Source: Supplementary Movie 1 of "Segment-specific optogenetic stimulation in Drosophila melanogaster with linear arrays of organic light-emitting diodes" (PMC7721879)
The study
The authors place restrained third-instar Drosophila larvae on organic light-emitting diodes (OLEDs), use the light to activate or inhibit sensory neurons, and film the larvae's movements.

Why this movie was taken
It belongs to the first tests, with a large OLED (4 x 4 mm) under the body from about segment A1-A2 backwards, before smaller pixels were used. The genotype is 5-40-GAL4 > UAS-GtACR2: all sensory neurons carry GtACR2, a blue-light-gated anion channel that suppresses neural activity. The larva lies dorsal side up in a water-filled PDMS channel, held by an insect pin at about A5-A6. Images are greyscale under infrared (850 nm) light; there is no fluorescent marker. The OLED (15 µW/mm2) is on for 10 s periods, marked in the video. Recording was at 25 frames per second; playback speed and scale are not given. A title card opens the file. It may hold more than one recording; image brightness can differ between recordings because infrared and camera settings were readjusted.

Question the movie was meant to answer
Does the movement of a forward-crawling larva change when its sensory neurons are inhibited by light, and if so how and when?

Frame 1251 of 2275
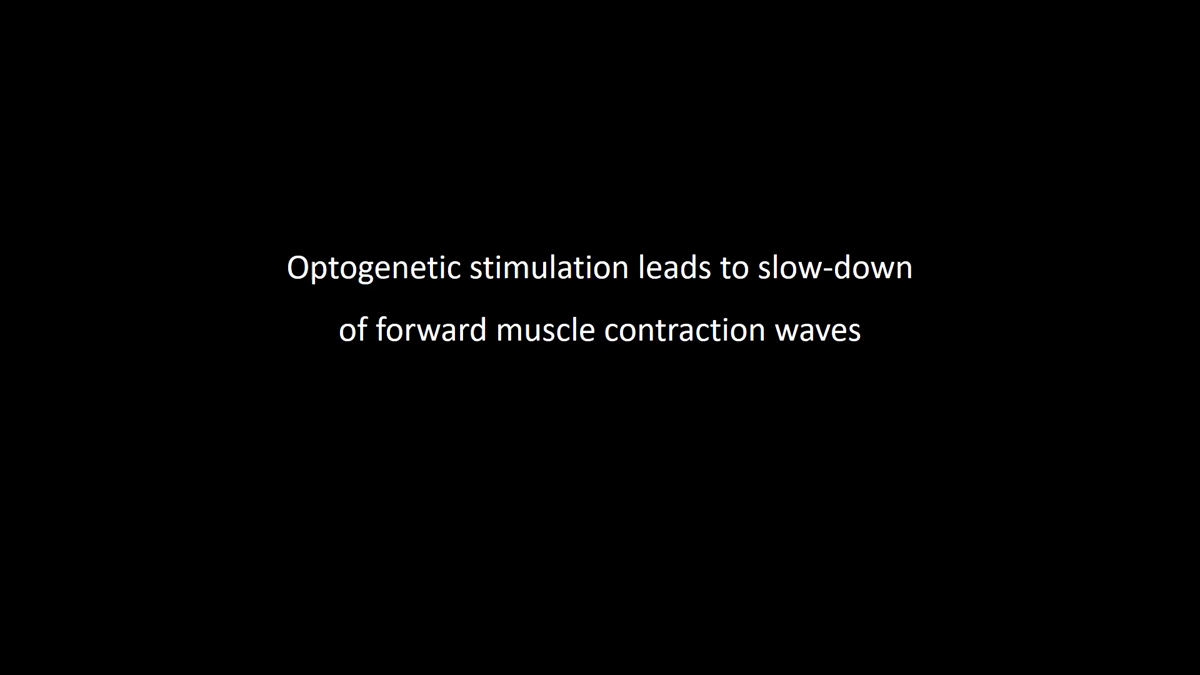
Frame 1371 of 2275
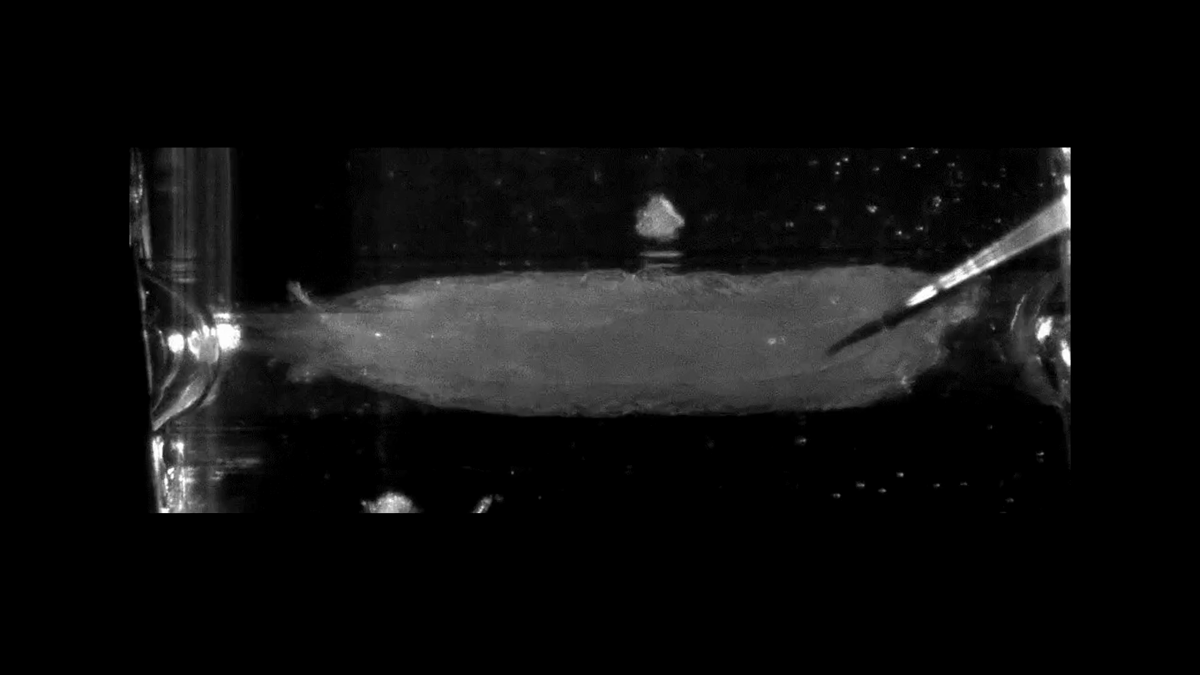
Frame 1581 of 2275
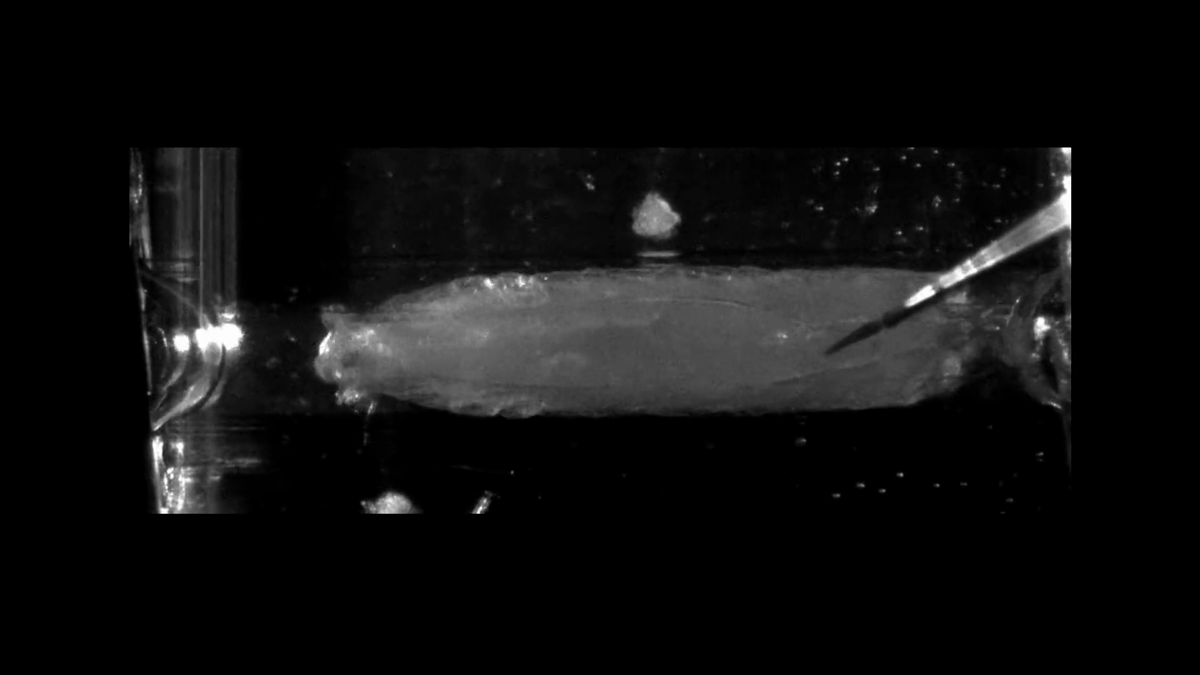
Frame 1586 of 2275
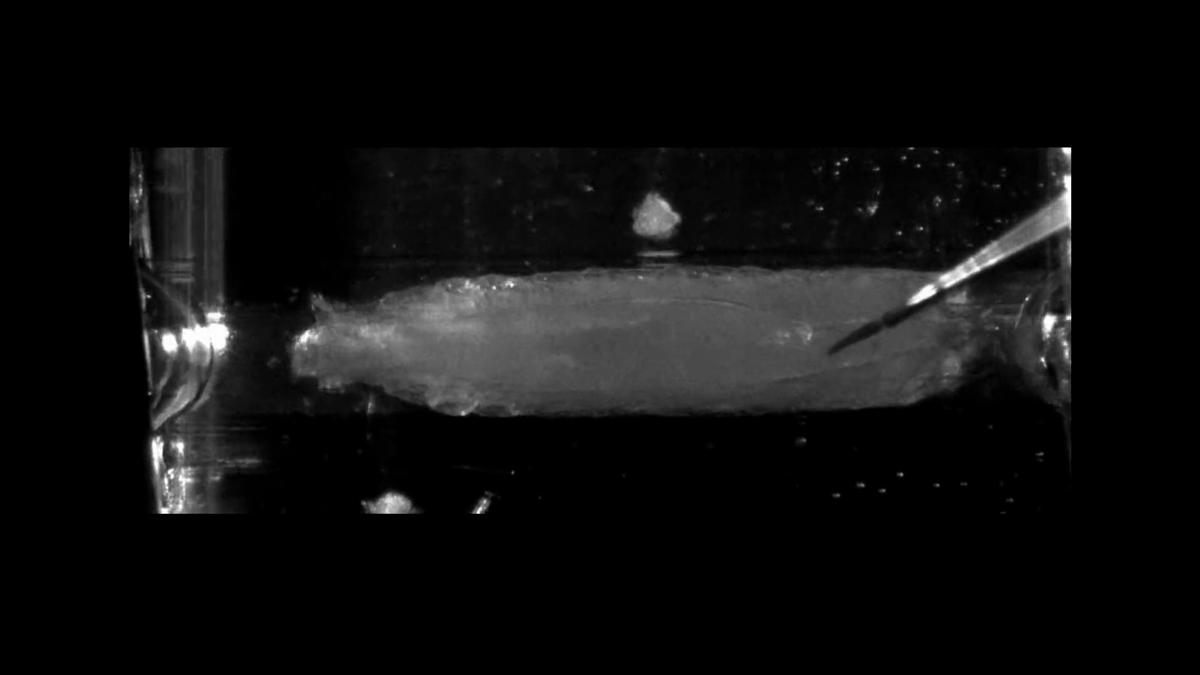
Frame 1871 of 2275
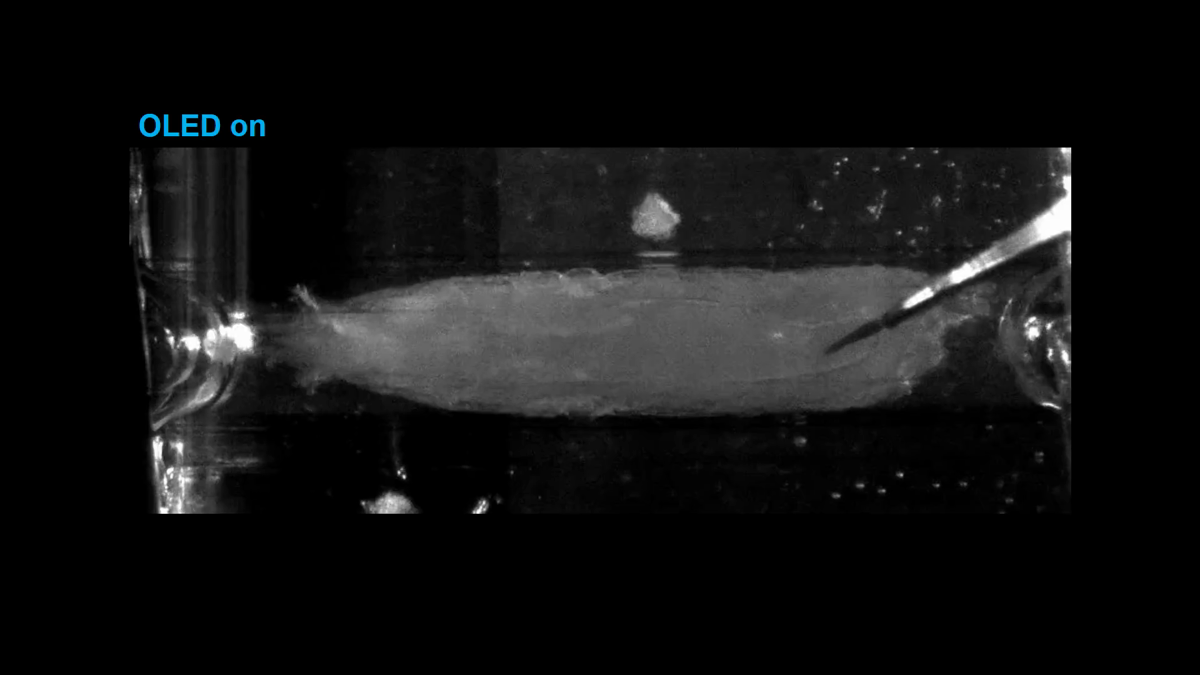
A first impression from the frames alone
Light onset is followed by an extra, early tail draw-up in the middle of a wave. Seen: the tail is drawn up near 1607, is letting go by about 1665, then is drawn up again within about 1 s of light onset (about 1671) and held until 1767. The anterior spiracle moves back by 1687 and forward again by 1752, so the second pull also pushes the front out. Two baseline waves were about 160 frames apart, so the next pull was due near 1767; this one is roughly 65-70 frames early and interrupts a wave that had already left the rear. Inference: this looks like a phase reset or an active onset response, not only a failed handover. Silencing could remove sensory inhibition of the hindmost motor circuits. Alternatively, GtACR2 could briefly excite axons or terminals where internal chloride is high, or blue light could startle the larva. The first larva's pull at 636-649 came on schedule, so it cannot separate these. One event only.

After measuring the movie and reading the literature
Fly larva's tail re-contracts as light comes on
In one fruit-fly larva, switching on the light that silences its sensory neurons was followed within half a second by the tail, which had partly let go, pulling in again for over two seconds before the same forward wave carried on; this was seen once, so a link to the light is untested.

No file here can test whether light caused this event: there is one event, in one larva, and no other GtACR2 movie. What follows separates what is seen from what is guessed.

A crawling fly larva draws its tail forward, lets it go as contraction moves to the next segments, and repeats. In the second larva this cycle was disturbed as light began silencing its sensory neurons.

The movement is real. The tail was drawn up from frame 1605, let go partly from about 1661, and stood at 888-891 px when light came on between 1669 and 1673. By 1681 it was moving in again, by 1693 it had reached 861 px, and it stayed until 1761, about 2.4 s. The frames show it. It is confined to the middle and upper rear; the lower contour stayed drawn in throughout.

The first reader's details need correcting. Earlier pulls were about 175 frames apart, so this one came about 95 frames early. It looks less like a new wave than a partial return to the state just left: texture ahead of the pin went back to where it lay before the release, though with modest correlation and little recovery at the front, and only one wave emerged afterwards. I favour a stalled wave with a re-contracting rear over a phase reset, at about 45%.

Controls help somewhat. One larva without the channel showed no extra pull at 4 of 4 onsets up to 32 µW/mm2, against startle; wave phase was not matched. Activating the same neurons with CsChrimson also holds the tail drawn up, so loss of feedback, excess of it, or brief excitation of axons by GtACR2, known in mammalian neurons, could each give this posture.

Chance remains serious. Larva 1 made a double pull in the dark soon after light-off. In larva 2 the 1605 pull was already slow and its release had stalled by 1665, before the light. Larva 1's onset pull was on schedule.

The source paper reports slowed waves with whole-body inhibition, and forward waves when A6-A7 is inhibited; I found no onset tail pull described or plotted. Halorhodopsin work shows slowed crawling after sensory silencing, and halted waves that resume after motor silencing. This is best regarded as one possible instance of a known response. Light onsets at many wave phases would settle it.

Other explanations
1. Coincidental irregular double pull: about 27%. For: larva 1 made one double pull in the dark (edge 957 to 921 px, out to 939, in to about 925 near 981), within 1.5 s of light-off; the plateau preceded light. Against: 0 of 3 fully dark pulls in larva 2 and 0 of 20 pull minima in Movie 3 before 61 µW/mm2 (sampled every 6 frames).
2. Phase reset, or a new forward wave started from the tail: about 15%. For: inhibiting A6-A7 alone mostly evokes forward waves. Against: two pulls gave one wave, and the mid-body went back rather than forward.
3. Brief GtACR2 excitation of sensory axons: about 10%. For: onset spikes in mammalian axons (PMC6175909); CsChrimson also gives fast held tail pulls. Against: the pull lasts 2.4 s, and that paper found fewer onset spikes in 5 s light. Untested in larval sensory neurons here.
4. Startle by blue light: about 3%. Against: control movie at 15 µW/mm2 and most controls in Fig. 3b. The control onset was not matched for wave phase.
5. Brightness or splice artefact: under 1%.

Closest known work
Nearest: PMC7721879 (source, opened): same genotype and light; whole-body inhibition slows waves, A6-A7 inhibition evokes forward waves. What is left as new is only the single early tail re-contraction at onset.
PMC3247229 (opened, passages): NpHR in sensory feedback neurons slows locomotion; brief motor-neuron inhibition halts a wave that resumes where it stopped. Same: halt and resume. Differs: the halt is from motor neurons, and whole-body contraction comes at light-off; no onset tail pull in the passages read.
PMC6175909 (opened, passages): GtACR2 evokes onset spikes in mammalian axons. Same tool; different cells, no larval behaviour.
PMC6029800 and PMC4829418 (abstracts only): NpHR inhibition followed by excitation in larval motor neurons; a wave circuit modulated by stretch receptors. Leads, not tests.

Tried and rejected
Brightness or splice artefact: rejected. Passive backward push from relaxing segments: wrong direction. Larva 1 as a replicate: its onset pull was visible by 637, on its roughly 104-frame schedule, so uninformative. Apparent double pulls of larva 1 near 365 and 581 were tail tips crossing the measuring row; 1193-1217 is a two-step pull, not a double one. Tail-block texture correlation is dominated by the pin. Lower edge y405-420 jumps between contours elsewhere, but its lack of a second pull is reported as evidence against. Flow underestimates edge travel, so it was used for direction.

